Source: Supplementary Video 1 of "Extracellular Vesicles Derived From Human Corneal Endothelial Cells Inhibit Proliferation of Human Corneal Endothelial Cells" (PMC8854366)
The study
The authors collect EVs released by the human corneal endothelial cell line HCEC-12, characterise them, and test what adding them does to HCEC-12 cells, cultured donor human corneal endothelial cells, and scratched human, pig and rabbit corneas.

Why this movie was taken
It is part of the counting and sizing of the EV preparation. HCEC-12 cells were kept in serum-free medium for up to 72 h; the medium was cleared by low-speed spins, passed through a 0.22 µm filter, ultracentrifuged twice at 100,000 x g, and the pellet resuspended in sterile PBS. The suspension was filmed in a NanoSight NS300, which tracks particles in liquid by the light they scatter; no cells are in view and no dye is mentioned for this measurement. Single greyscale panel. Analysis settings: 22 °C, viscosity 0.953 cP, 1,498 frames at 25 frames per second; which part this clip covers is not stated. No clock or scale bar.

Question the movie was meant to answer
Are there particles in the preparation, and how do they look and move?

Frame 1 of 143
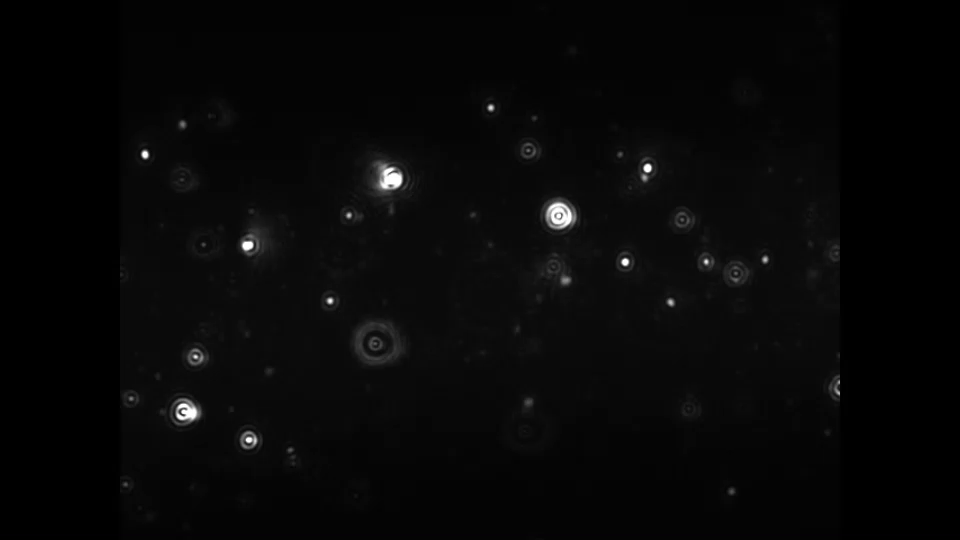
Corneal endothelial cells, like most cells, shed membrane-bounded vesicles: exosomes when multivesicular endosomes fuse with the plasma membrane, and microvesicles by budding from the surface. Each is a lipid bilayer enclosing a little cytoplasm, and can carry proteins and RNA to neighbouring cells. Here HCEC-12 vesicles have been separated from their cells and suspended in PBS, so nothing is being secreted or taken up. What remains is physical: water molecules should buffet each particle into Brownian motion, with smaller particles diffusing faster. At these settings a 100 nm vesicle would diffuse at roughly 4–5 µm²/s, and tracking that wandering gives its hydrodynamic size.

The preparation does contain particles: a few dozen distinct scatterers, mostly separate, plus many fainter ones. They are probably mixed in size, since scattering rises steeply with diameter and a few far outshine the rest, though position in the laser beam also matters. The brightest may be large vesicles or clumps formed during pelleting, as the 0.22 µm filter came earlier. Ringed particles probably lie out of focus, so ring width is not vesicle diameter. Some close pairs could be aggregates or chance overlaps at different depths. Scatter alone cannot distinguish vesicles from protein aggregates or lipoproteins, and one frame cannot show motion.

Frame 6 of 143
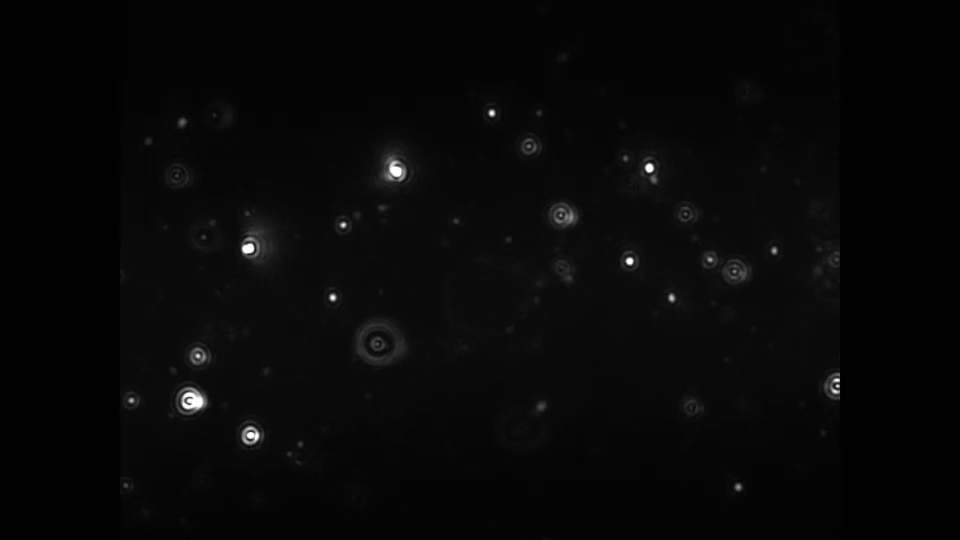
The particles are now moving, and they move as freely suspended ones should: each takes short steps in its own direction, so water molecules, not flow alone, are displacing them. One goes one way while its neighbour goes another, on top of perhaps a slight shared drift. Several faint particles travel furthest while the large ringed one hardly moves, which fits smaller vesicles diffusing faster, though this is only about 0.2 s if the clip runs at capture rate.

A few bright particles also flicker. The central one fades sharply and partly recovers, and the brightest briefly splits into two lobes. A round vesicle turning in place would scatter steadily, so these are probably irregular clumps or joined vesicles tumbling; interference between close neighbours could do the same. Brightness is therefore a poor size gauge for them. One bright particle keeps a faint companion at similar distance while its bearing swings, consistent with a loose doublet but not proof of attachment.

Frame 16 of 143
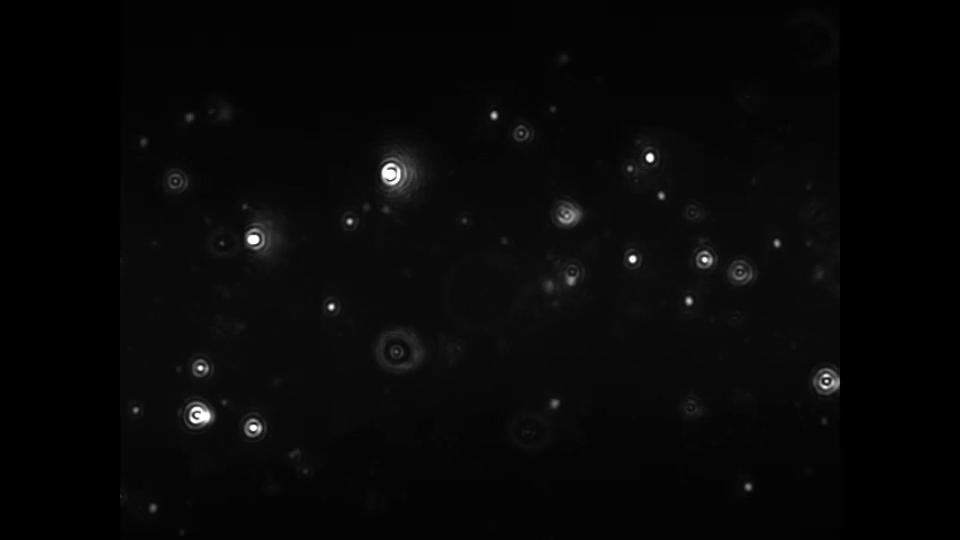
The vesicle preparation is still mixing by thermal motion, now with a weak common drift under it. Over these ten frames (about 0.3 s at capture rate, since some frames repeat the one before), neighbours again part in different directions, but many particles on both sides end displaced the same way. Assuming the usual 100 µm field, the shared shift is about 0.6 µm against about 1.4 µm moved by a typical particle, so random molecular kicks still dominate. A slow current, thermal or left over from loading, would explain the bias.

Two earlier readings weaken. The large ringed particle, which I called nearly still, has now moved among the furthest, nearly 3 µm, so one brief step says little about size, and its wide rings may reflect defocus alone. The faint companion of the bright particle has also moved well away, so that pair was probably a chance neighbour rather than a doublet.

The brightest particle keeps changing from lobed to rounder, which still fits a tumbling aggregate or overlapping scatterers. Several faint particles brighten or fade, probably diffusing through the focal depth, which shortens usable tracks.

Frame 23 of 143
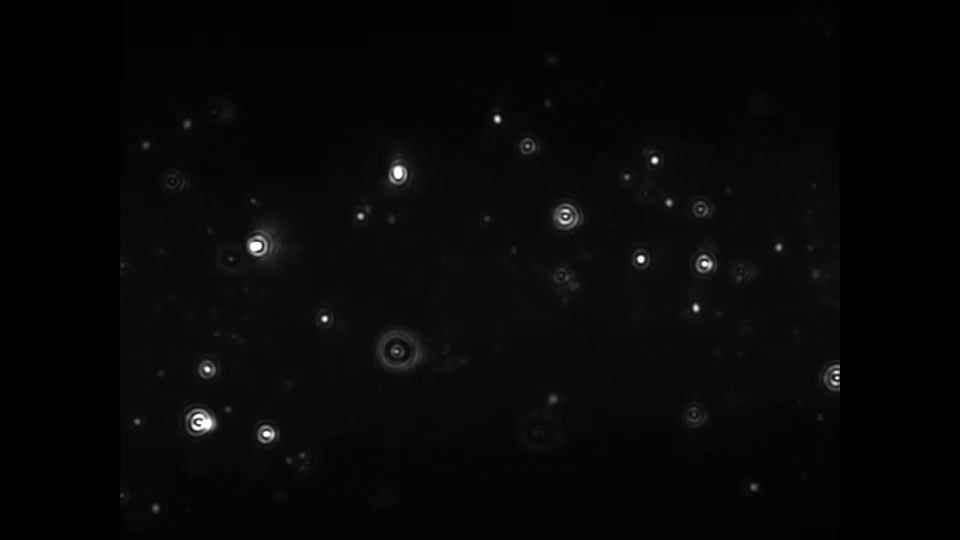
The vesicles still diffuse independently, and the common drift continues over these seven frames (about 0.2 s at capture rate). Many bright and faint particles end up displaced to the same side as before, and somewhat downward, probably by a slow current. The bias is smaller than a typical step, but unlike the random steps it adds up over time. It has to be subtracted before sizing, or slow particles would look faster and thus smaller.

Random motion persists on top: a few particles go against the drift, and the large ringed one wanders out and back, ending almost where it began.

The central particle fades and then rebrightens, and two others dip and recover, while the brightest loses its wide glare. If this is tumbling, it suggests clumps several hundred nanometres across, since a 100–200 nm particle would turn within milliseconds and blur out; moving through uneven laser light could also do it.

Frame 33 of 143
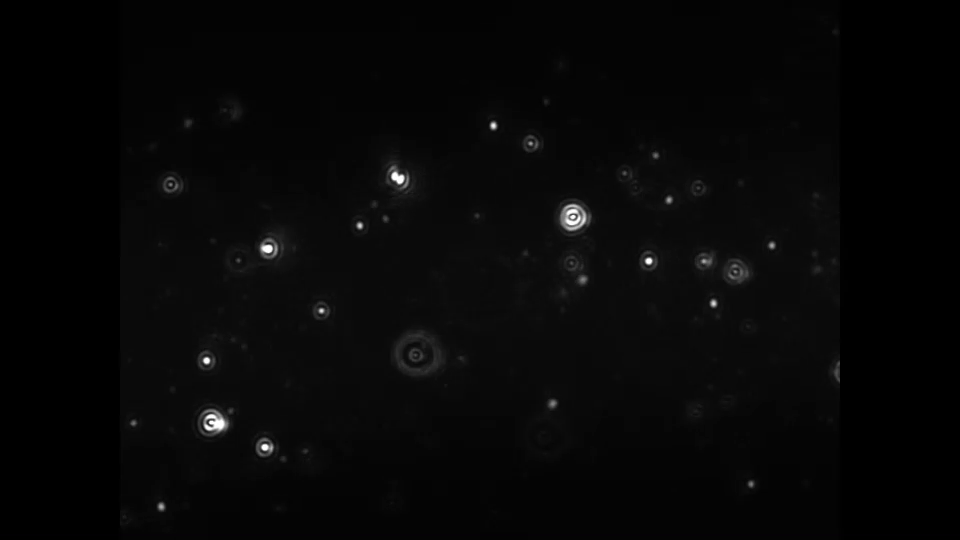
The particles keep diffusing independently over these ten frames (about 0.3 s at capture rate), and the shared drift is less uniform than I judged at frame 23. Most net shifts scatter in direction, with only a modest bias toward one side carried largely by several bright particles and the large ringed one. A current that varies with depth could do this, as could chance in so few steps. The ringed particle now travels among the furthest, after wandering back earlier, so size needs displacement averaged over many steps.

The central and left-hand bright particles dim and recover at different times, so this is not the laser flickering as a whole. The brightest again resolves into two lobes, still compatible with a tumbling clump. By contrast, the bright particle at lower left keeps a lobe on the same side as it moves: two joined particles should rotate, so a fixed optical distortion is also plausible.

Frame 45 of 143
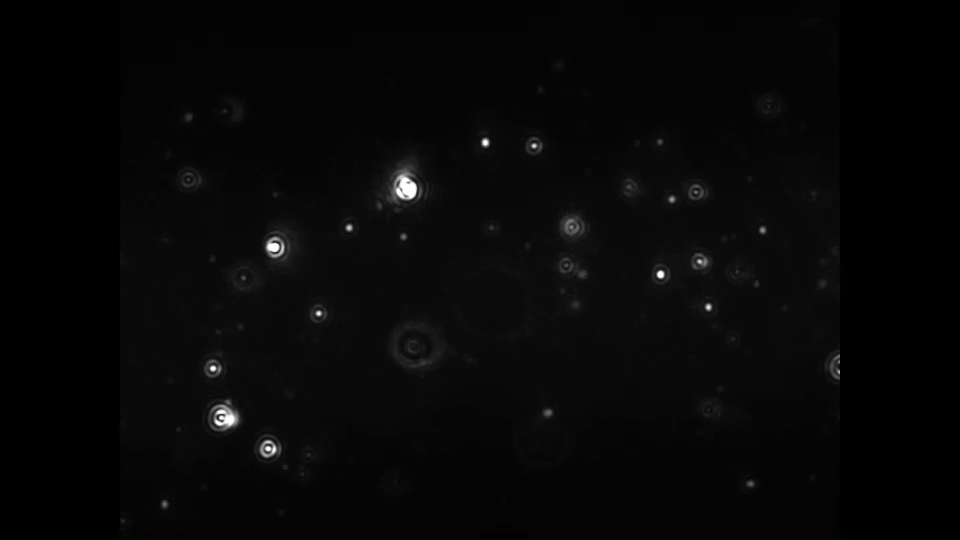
The preparation is still a freely diffusing suspension, with no sign of particles lastingly joining or coming apart over these twelve frames (about 0.4 s at capture rate). Neighbours again part in different directions. Most particles in the left half share a shift toward the middle while those opposite show no common direction, so any current probably differs across the chamber, though chance is not excluded.

Flicker and focus now separate. The large ringed particle almost vanishes, recovers and dims again while its rings keep nearly the same width, so a change of depth alone does not explain it; turning or interference fits better. The brightest fades, then flares. The central particle flashes for single images and then stays dim for about 0.2 s. Such mixed pacing does not fix a size: if it is tumbling, clumps from about half a micrometre to a micrometre are plausible. The lower-left particle's lobe still does not rotate, favouring optical distortion over a joined pair. A faint ringed particle emerges at upper right, probably by diffusing into the illuminated layer.

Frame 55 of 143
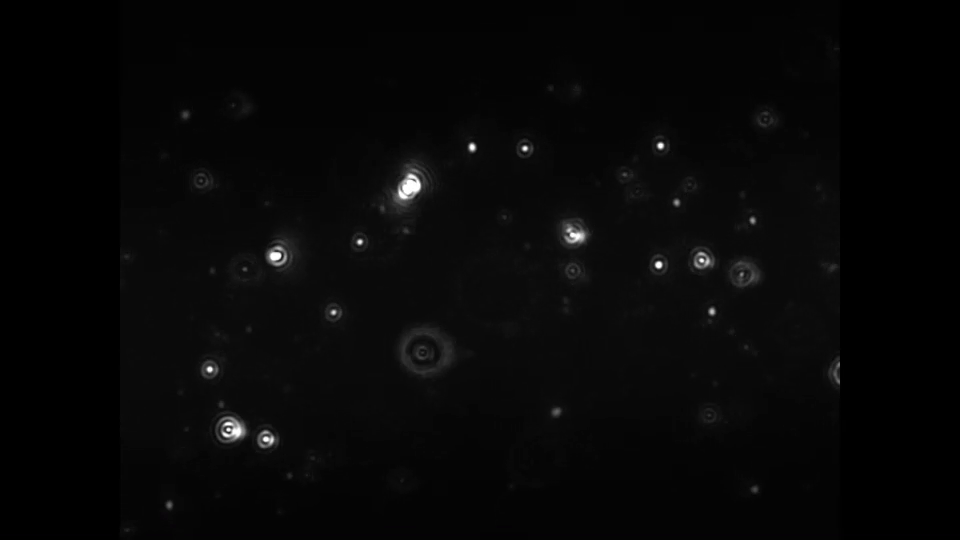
The vesicles stay suspended and diffuse freely over these ten frames (about 0.3 s at capture rate), with no lasting joining or splitting. The two bright lower-left particles close about a third of their gap without touching, as independent walkers can by chance. Most left-hand particles again shift toward the middle while a few upper ones move the opposite way, so a current that varies across the chamber remains plausible.

Flicker is fast. One upper-right particle is faint only in this interval's first image, having been bright in the image before, and is bright again 40 ms later, almost in place. That is a momentary dip, not a lasting step. The large ringed particle also fades and recovers. Meanwhile a compact right-hand particle holds steady brightness, so the light as a whole is not varying; irregular clumps turning would explain why only some flicker, though locally uneven light remains possible.

The brightest particle's two lobes point different ways at different moments, strengthening the tumbling-aggregate reading. The lower-left lobe keeps its side, and several other particles now brighten on that same side, further supporting an optical cause there. These clumps could be vesicles or co-pelleted protein.

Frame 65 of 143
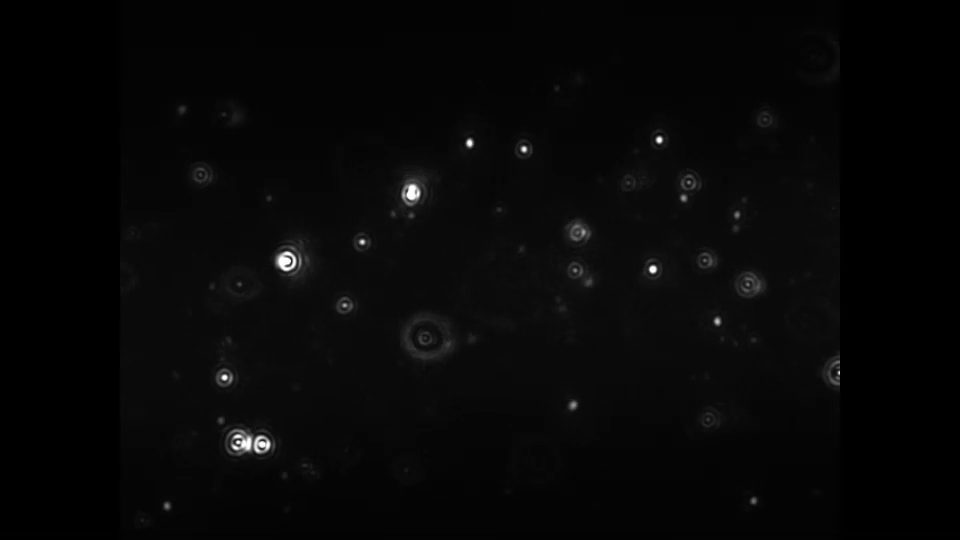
The vesicles remain freely suspended over these ten frames (about 0.3 s at capture rate), but the two bright lower-left particles have approached until their rings overlap. Their gap falls by another third, in two bouts at the start and end of the interval with a pause between, as each moves toward the other. Their centres stay separate, so this is neither fusion nor proven contact: they may lie at different depths, and the bright bridge is probably overlapping scatter. Only prolonged joint travel would indicate sticking.

Several mid- and lower-left particles shift toward the middle for a third interval, so a local slow current is possible, while upper-left ones move slightly upward and outward.

The large ringed particle nearly vanishes, then returns in the next image with similar ring width, again favouring turning or interference over a depth change. The brightest flares, then shrinks to two lobes, while a right-hand particle fades and only partly recovers. Their separate timing still fits irregular clumps tumbling independently.

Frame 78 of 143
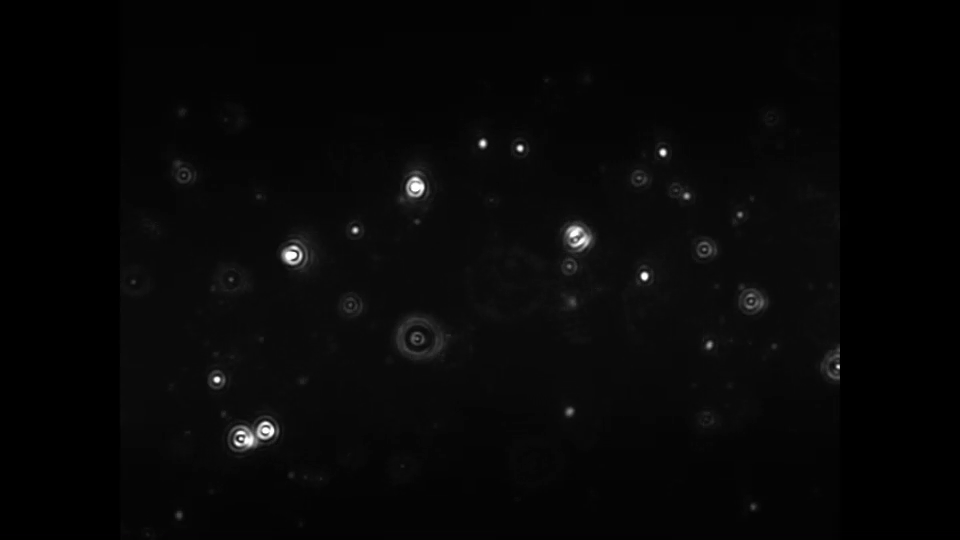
The two close lower-left particles stay neighbours but are not rigidly joined: over these 13 frames (about 0.4 s at capture rate) they draw slightly nearer, then return to about their starting gap while one swings upward past the other. If the field is the usual NS300 width of about 100 µm, their centres are still 3–4 µm apart, too far for two small vesicles in contact. The bright bridge I attributed to overlapping scatter stays on the same side of the left particle while its partner dims and moves, so it is probably that particle's fixed optical lobe.

The drift toward the middle on the left fades: sideways shifts there nearly cancel. Instead most left-hand particles rise while many right-hand ones sink, by about 0.7 µm on average each, so any current differs across the chamber, though chance could contribute.

The mid-left particle fades as its rings widen, consistent with diffusion out of focus. By contrast, the large ringed particle dims and recovers, and the central one flares, fades and rebrightens with bands, probably as irregular clumps turn.

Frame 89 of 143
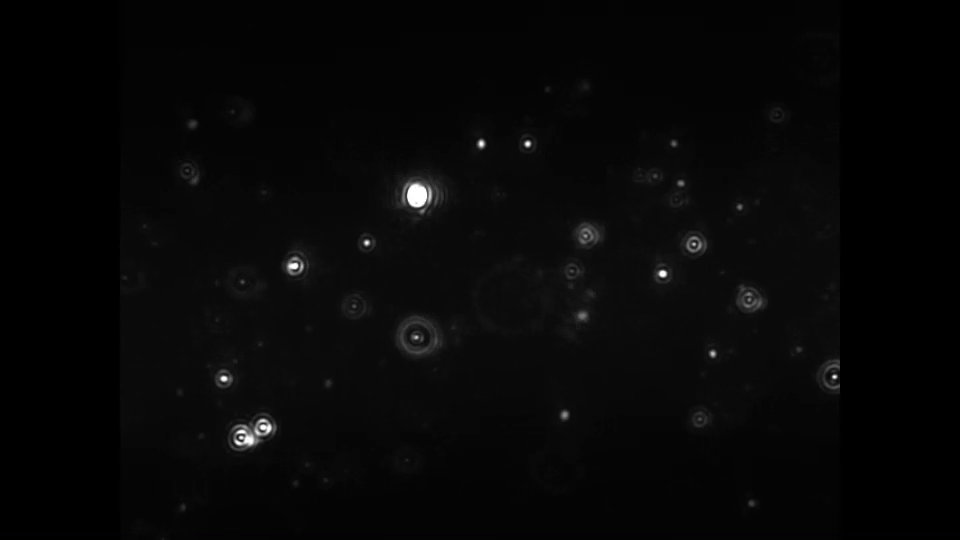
The vesicle preparation keeps diffusing, with no visible joining or splitting over these eleven frames (about 0.4 s at capture rate). The close lower-left particles remain neighbours: their gap narrows and widens by about a fifth without a trend, while their bearing swings, so they are not rigidly linked. About 0.8 s of shared proximity would allow a loose tether, though two slow walkers could do the same.

Several left-hand particles shift inward again, yet the close pair and large ringed particle show little net movement. A uniform current would carry large and small alike, so this is either flow that varies across the chamber or chance.

The brightest particle shrinks to an uneven shape, then recovers and flares, while the large ringed one fades and returns. The bright right-of-centre one drops abruptly and stays dim without its rings clearly widening. Such separate timing still favours irregular clumps turning, with interference or uneven light possible.

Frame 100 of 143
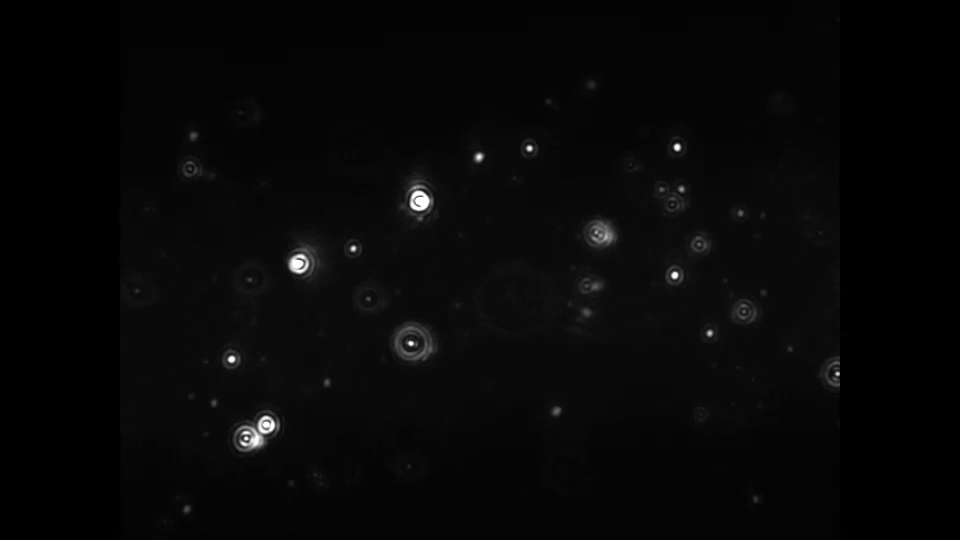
The vesicle preparation keeps mixing by diffusion over these eleven frames (about 0.4 s at capture rate). If the field is the usual 100 µm wide, several compact small particles shift roughly 2–3 µm in different directions, close to the 2.5 µm expected of a 100 nm vesicle. The brightest particle and the close pair move about 1 µm or less, as larger particles or clumps would, but single steps are too noisy to size any of them.

The close pair first widens its gap by nearly a third, then closes and ends where it began, so any tether would have to be loose; independent wandering suffices. Left-hand shifts now nearly cancel, while right-hand particles on average move about 0.5 µm the way the left-hand ones did earlier. That suggests weak shared drift rather than convergence on the middle.

The large ringed particle dims and recovers twice, and the brightest briefly becomes two-lobed, still consistent with turning clumps. The mid-left particle brightens and keeps its crescent facing one way, so its internal pattern is probably optical. At upper right, one particle drops to faint and recovers repeatedly, each time within an image or two, so it flickers without a lasting change.

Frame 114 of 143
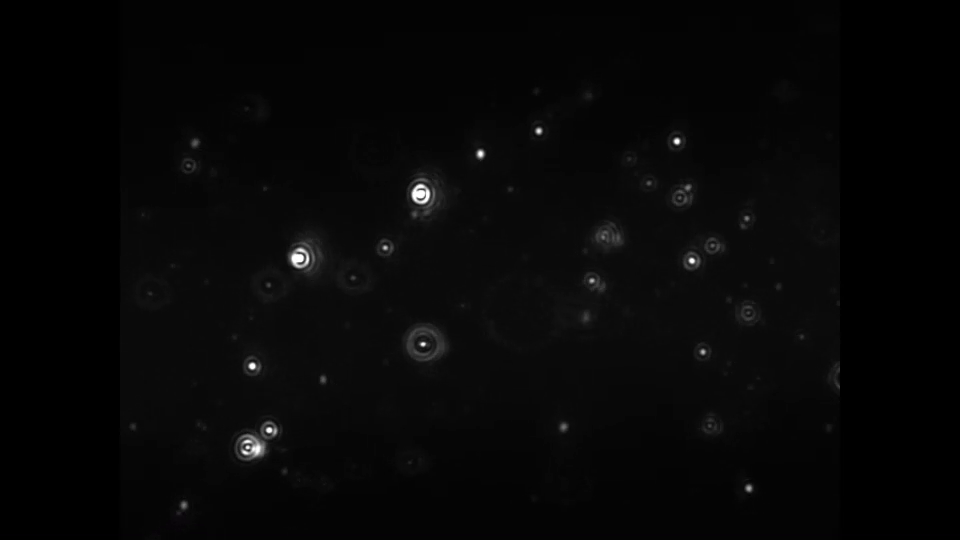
The vesicle preparation keeps diffusing, with a weak common drift beneath the random steps over these 14 frames (about 0.44 s at capture rate). Most of the clearer particles, on both sides and including the large ringed one, end displaced to the same side, by about 0.7 µm on average. Diffusion still dominates: a small compact particle near the middle-left travels about 4.5 µm (assuming the usual field width), while a faint ringed neighbour heads the other way. A 100 nm vesicle should typically cover about 2.8 µm, so both steps are ordinary.

The close pair sinks together, but the lower particle starts first and the bearing swings and returns, so rigid joining remains unlikely and a loose tether unproven. In the upper-right trio, one particle moves off while the other two come to overlap, which may be only alignment in depth.

The right-of-centre particle flares, then fades again, so its earlier drop was not lasting, as with a turning clump or uneven light.

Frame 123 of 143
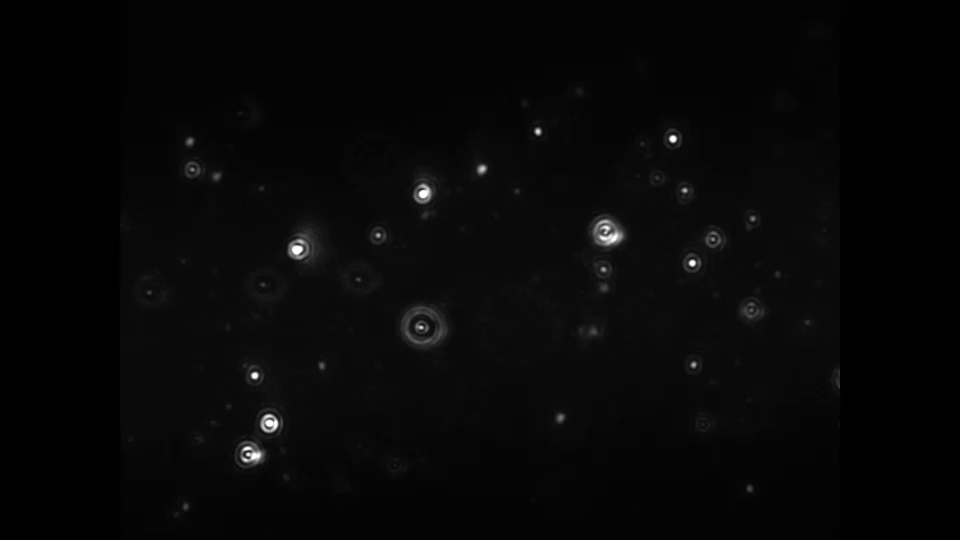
The vesicle preparation is still diffusing, and the common drift of the last interval does not continue over these nine frames (about 0.3 s at capture rate): sideways steps roughly cancel, with at most a slight upward bias. The large ringed particle climbs fairly steadily, about 2.3 µm assuming the usual field width, while a lower-left particle sinks. A 500 nm clump would typically cover about 1.0 µm, so the ringed one may be smaller than its rings suggest, or carried by local flow.

The close pair now separates, its gap growing by about 40% as one particle rises and the other sinks, weakening any tether. Right of centre, two overlapping particles also part, so that contact was probably only apparent, while two at upper right line up into almost one spot.

The bright upper-central particle flares, then drops within one image and stays dimmer to the end of the interval. The ringed one almost disappears and returns in the next image. A half-micrometre clump could turn about 50° in 40 ms, so clumps of that size suffice; interference or uneven light could also contribute.

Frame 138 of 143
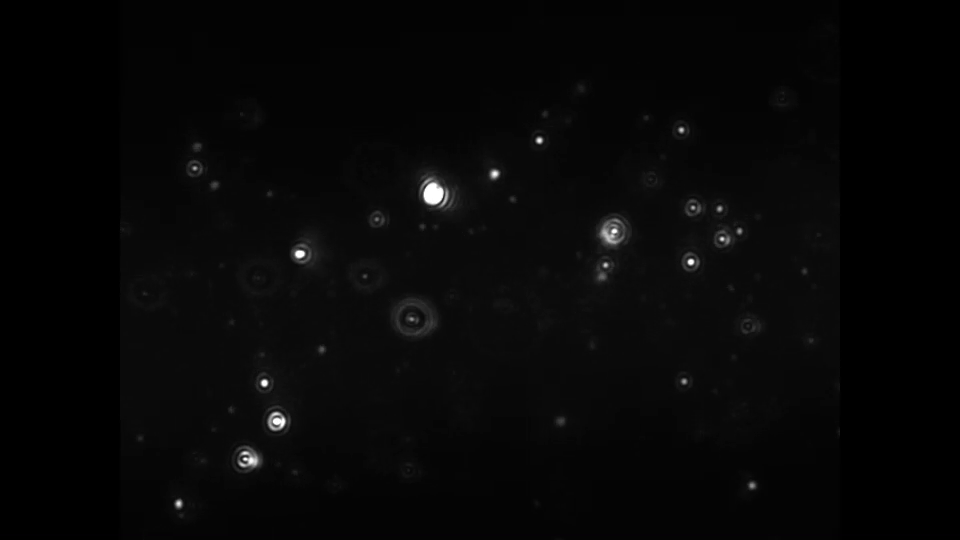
The vesicle preparation is still diffusing over these 15 frames (about 0.5 s at capture rate). A weak sideways drift returns, clearest among right-hand and fainter particles, while vertical shifts are mixed: the large ringed particle and a compact neighbour rise and several lower-right particles sink. Assuming the usual field width, the brighter trackable particles move about 1.4 µm on average. A 100 nm vesicle should average about 2.6 µm, so these may be several hundred nanometres across, though bright scatterers are a biased sample and the scale is assumed.

The lower-left pair first closes slightly, then widens to about 7 µm, nearly twice its gap at frame 78, so lasting attachment is now very unlikely. At right, an overlapping spot resolves into two particles that diffuse apart, again more like chance alignment than adhesion.

The upper-central particle switches between dim and bright several times, some changes within 40 ms, and ends bright, while the left one brightens, then fades. Their separate timing still fits turning irregular clumps or uneven light. The preparation clearly contains mobile particles; scatter cannot show that each is a vesicle.

